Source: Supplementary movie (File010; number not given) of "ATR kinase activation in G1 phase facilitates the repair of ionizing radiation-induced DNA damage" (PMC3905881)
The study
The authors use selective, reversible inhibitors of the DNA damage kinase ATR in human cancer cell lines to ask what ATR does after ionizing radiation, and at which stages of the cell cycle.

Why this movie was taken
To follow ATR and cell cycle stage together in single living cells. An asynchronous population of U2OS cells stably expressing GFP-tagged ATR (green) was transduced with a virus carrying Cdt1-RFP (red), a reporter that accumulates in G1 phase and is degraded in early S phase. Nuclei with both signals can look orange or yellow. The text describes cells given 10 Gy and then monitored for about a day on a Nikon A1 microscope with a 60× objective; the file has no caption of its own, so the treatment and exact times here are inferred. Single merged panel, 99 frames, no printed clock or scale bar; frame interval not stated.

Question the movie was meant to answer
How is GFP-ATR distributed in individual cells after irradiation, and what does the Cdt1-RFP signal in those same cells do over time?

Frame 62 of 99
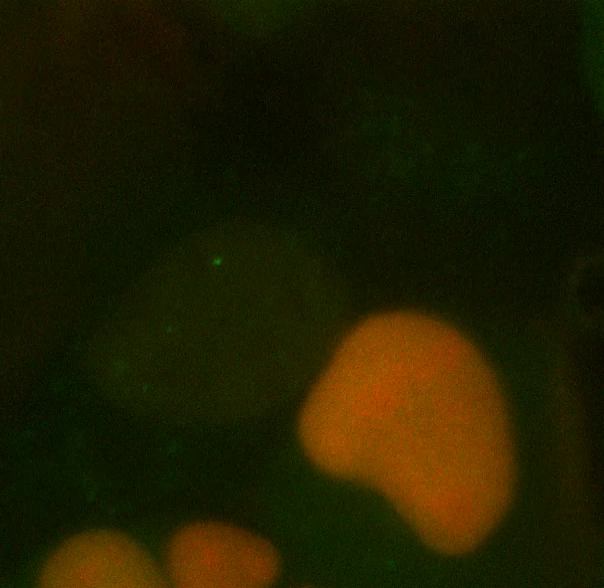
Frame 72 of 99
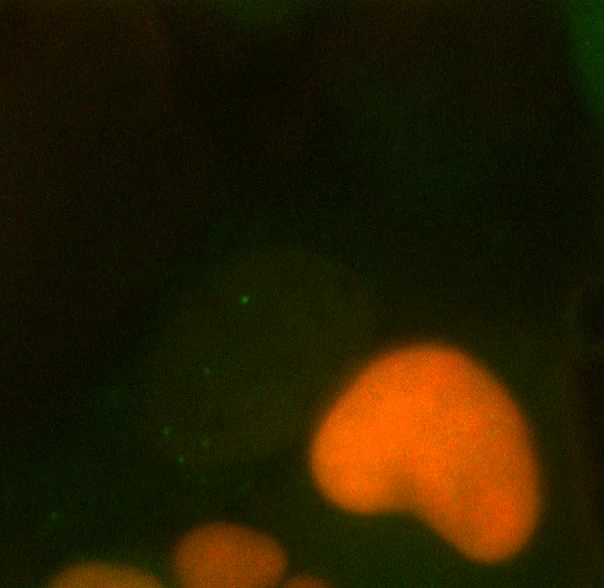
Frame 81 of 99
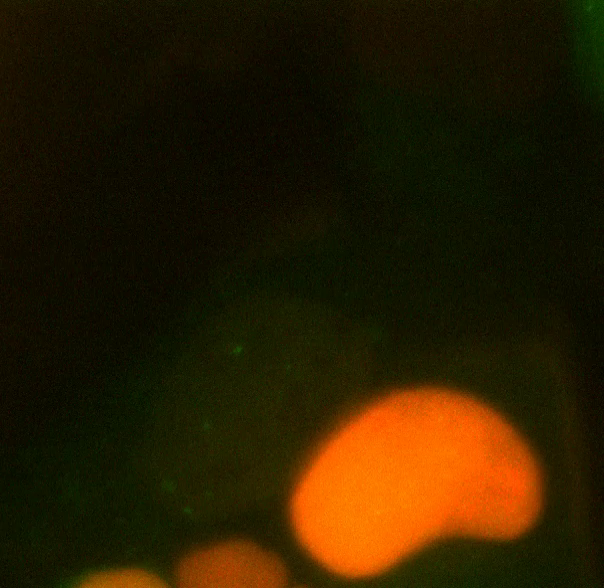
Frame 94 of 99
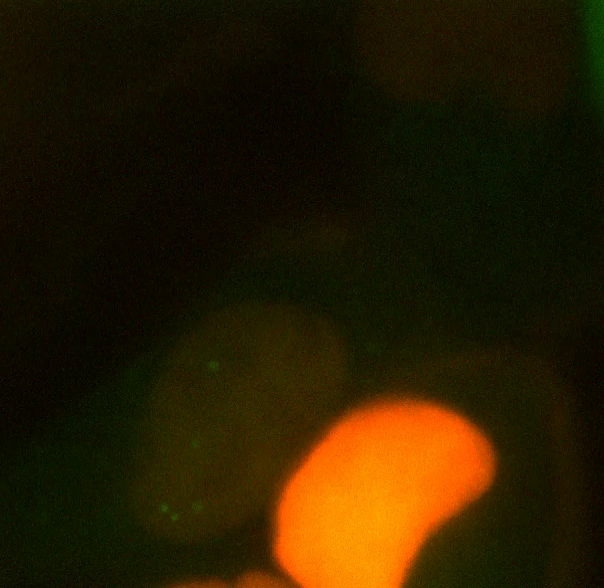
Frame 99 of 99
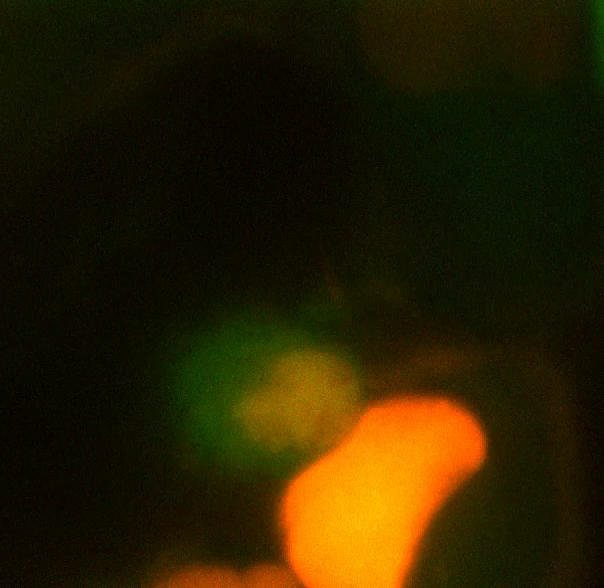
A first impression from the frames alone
Cdt1-RFP returns after its trough without an intervening division, and the cell then rounds abruptly. Seen: Cdt1-RFP fades to a floor at about frames 64-73, then rises from about frame 80 in the same undivided nucleus, proportionally more than GFP-ATR, until the cell contracts into a ball in the last frames. Known: reporters sensitive to CRL4-Cdt2 can reaccumulate in G2, whereas SCF-Skp2-type reporters should stay low until after mitosis. Inference: this is either G2 followed by mitotic entry, or mitotic bypass followed by death. If it is G2, a Cdt1-positive nucleus in this system cannot be read as G1, which affects any cell-cycle assignment of ATR behaviour.

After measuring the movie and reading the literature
G1 marker returns in one undivided irradiated cell
In one irradiated cancer cell the red G1 marker fades to about a tenth of its starting level and then climbs back about threefold with no division seen before the cell abruptly shrinks, but the movie cannot tell whether its cell cycle went backwards or its marker supply rose.

The mechanism cannot be tested here: nothing marks S or G2, nothing controls for reporter supply, and the recording stops as the cell rounds. The one comparable cell in the companion movie lost its red marker and never regained it.

What is seen is sound, in one cell. The central nucleus starts bright for Cdt1-RFP, fades about tenfold to a floor around frames 66-76, and then brightens until frame 97. At the nuclear edge facing away from its brilliant neighbour the red step grows about threefold, from 8-9 to 24 counts, while the green step grows 1.5-fold, from 7.0 to 10.7. Most of that green change is what red bleed-through would give, if the neighbour's slope measures bleed-through. A disc measurement is less favourable: red rises 3.7-fold and green about doubles, partly because its background darkens. Field-wide red levels are constant, so display gain is not the cause. One nucleus with its GFP foci can be followed without a division.

What it means is open. Damaged U2OS or RPE1 cells can slip from G2 to a G1-like state without mitosis, shown elsewhere with geminin and DNA or cyclin markers. That could explain this cell, and I give it about 35%. But it faded half as fast as the companion cell and kept about a tenth of its red, so it may never have entered S phase. All 4 assessable red nuclei in the field brighten late. Since the reporter came from a transient virus, a late rise in supply in an arrested cell is at least as likely, about 45%. Against it, one nucleus in the companion movie stays at zero and another dims. G2 followed by mitosis is the weakest biological reading.

The last two frames show sudden contraction. About 9% of red but 26% of green lies outside the compact body. An open mitosis should release a soluble nuclear reporter, so shrinkage or death is favoured, at about 60%, from a single final frame.

The paper reports only the loss of Cdt1-RFP at 2-8 h and plots no time course; Figure 4E and Supplementary Figure S4 are fixed cells. Its G1 claim rests on foci at 75 min and is untouched. The nearest known work is PMC7619399. What remains new is one unproven example after 10 Gy: a caution about reading a late red nucleus as newly divided G1, not evidence about irradiated cells in general.

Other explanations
1. Late rise in reporter supply from the transient virus, in a cell that stayed in G1 or early S with incomplete degradation (about 45%, as likely as or likelier than bypass). For: virus delivery; 4 of 4 assessable red nuclei in the field rise late (centre; neighbour; top-right net 3.9 to 19.0, f56-96; bottom 99 to 140, f56-80); slow fade and 10% residual. Against: in the other movie one nucleus stays at zero and another, touching the edge, dims from 106 to 73; debris in the main field dims, 213 to 158, f44-54, though debris may not make protein. No supply control exists.
2. G2 re-accumulation of a CRL4-Cdt2-type reporter, then mitotic entry (about 12%). For: full-length Cdt1 returns in late S/G2. Against: Premo Cdt1-RFP is believed to carry the Skp2-type fragment (established knowledge, unconfirmed in the paper passages read and in search); red is still confined at f99.
3. Focus, thickness, neighbour glow or display gain as the whole cause (about 5%). For: disc green also doubles, near-side glow is real. Against: edge step 3-fold red against 1.5-fold green, ratio 1.26 to 2.28, and constant field percentiles.
4. Missed division (under 3%). Against: one nucleus and its foci followed.

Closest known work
Nearest: PMC7619399 (opened). U2OS and RPE1 with Fucci(CA)2: G2-to-G1 transit without chromosome condensation or envelope breakdown, in about a third of cyclin E-expressing cells, slow and variable. Same: U2OS, Cdt1 reporter, no mitosis. Differs: replication stress not IR, and geminin and H2B show the phase.
PMC12316910 (opened): RPE1 FUCCI, high damage in late S/G2 gives geminin loss and Cdt1 accumulation without mitosis. Differs: neocarzinostatin, RPE1.
PMC4472673 (opened): HeLa-Fucci after 5 Gy; only a few of over 600 cells went green to red without cytokinesis.
PMC5418196 (opened): p21 and APC/C-Cdh1-dependent exit from G2 after damage; mechanism.
PMC7473519 (opened): full-length Cdt1 re-accumulates in late S/G2; basis of rival 2.
Left as new: only one example after 10 Gy in GFP-ATR U2OS, starting Cdt1-positive and ending in abrupt shrinkage, with phase unproven.

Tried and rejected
Whole-nucleus masks merged with the neighbour at f46-49 and leaked along its rim. Automatic focus tracking failed after f72; those centre-cell values are discarded. The f99 halo fractions of a check were replaced by a check. The ellipse areas of a check scatter from 30,000 to 49,000 px and are not used, so nuclear growth is not claimed as evidence. Gain change, glow and green leaking into red were tested and rejected as the main cause. The Premo degron could not be settled by search. My earlier 45% for bypass was too high once the 4 of 4 late-brightening nuclei were counted.

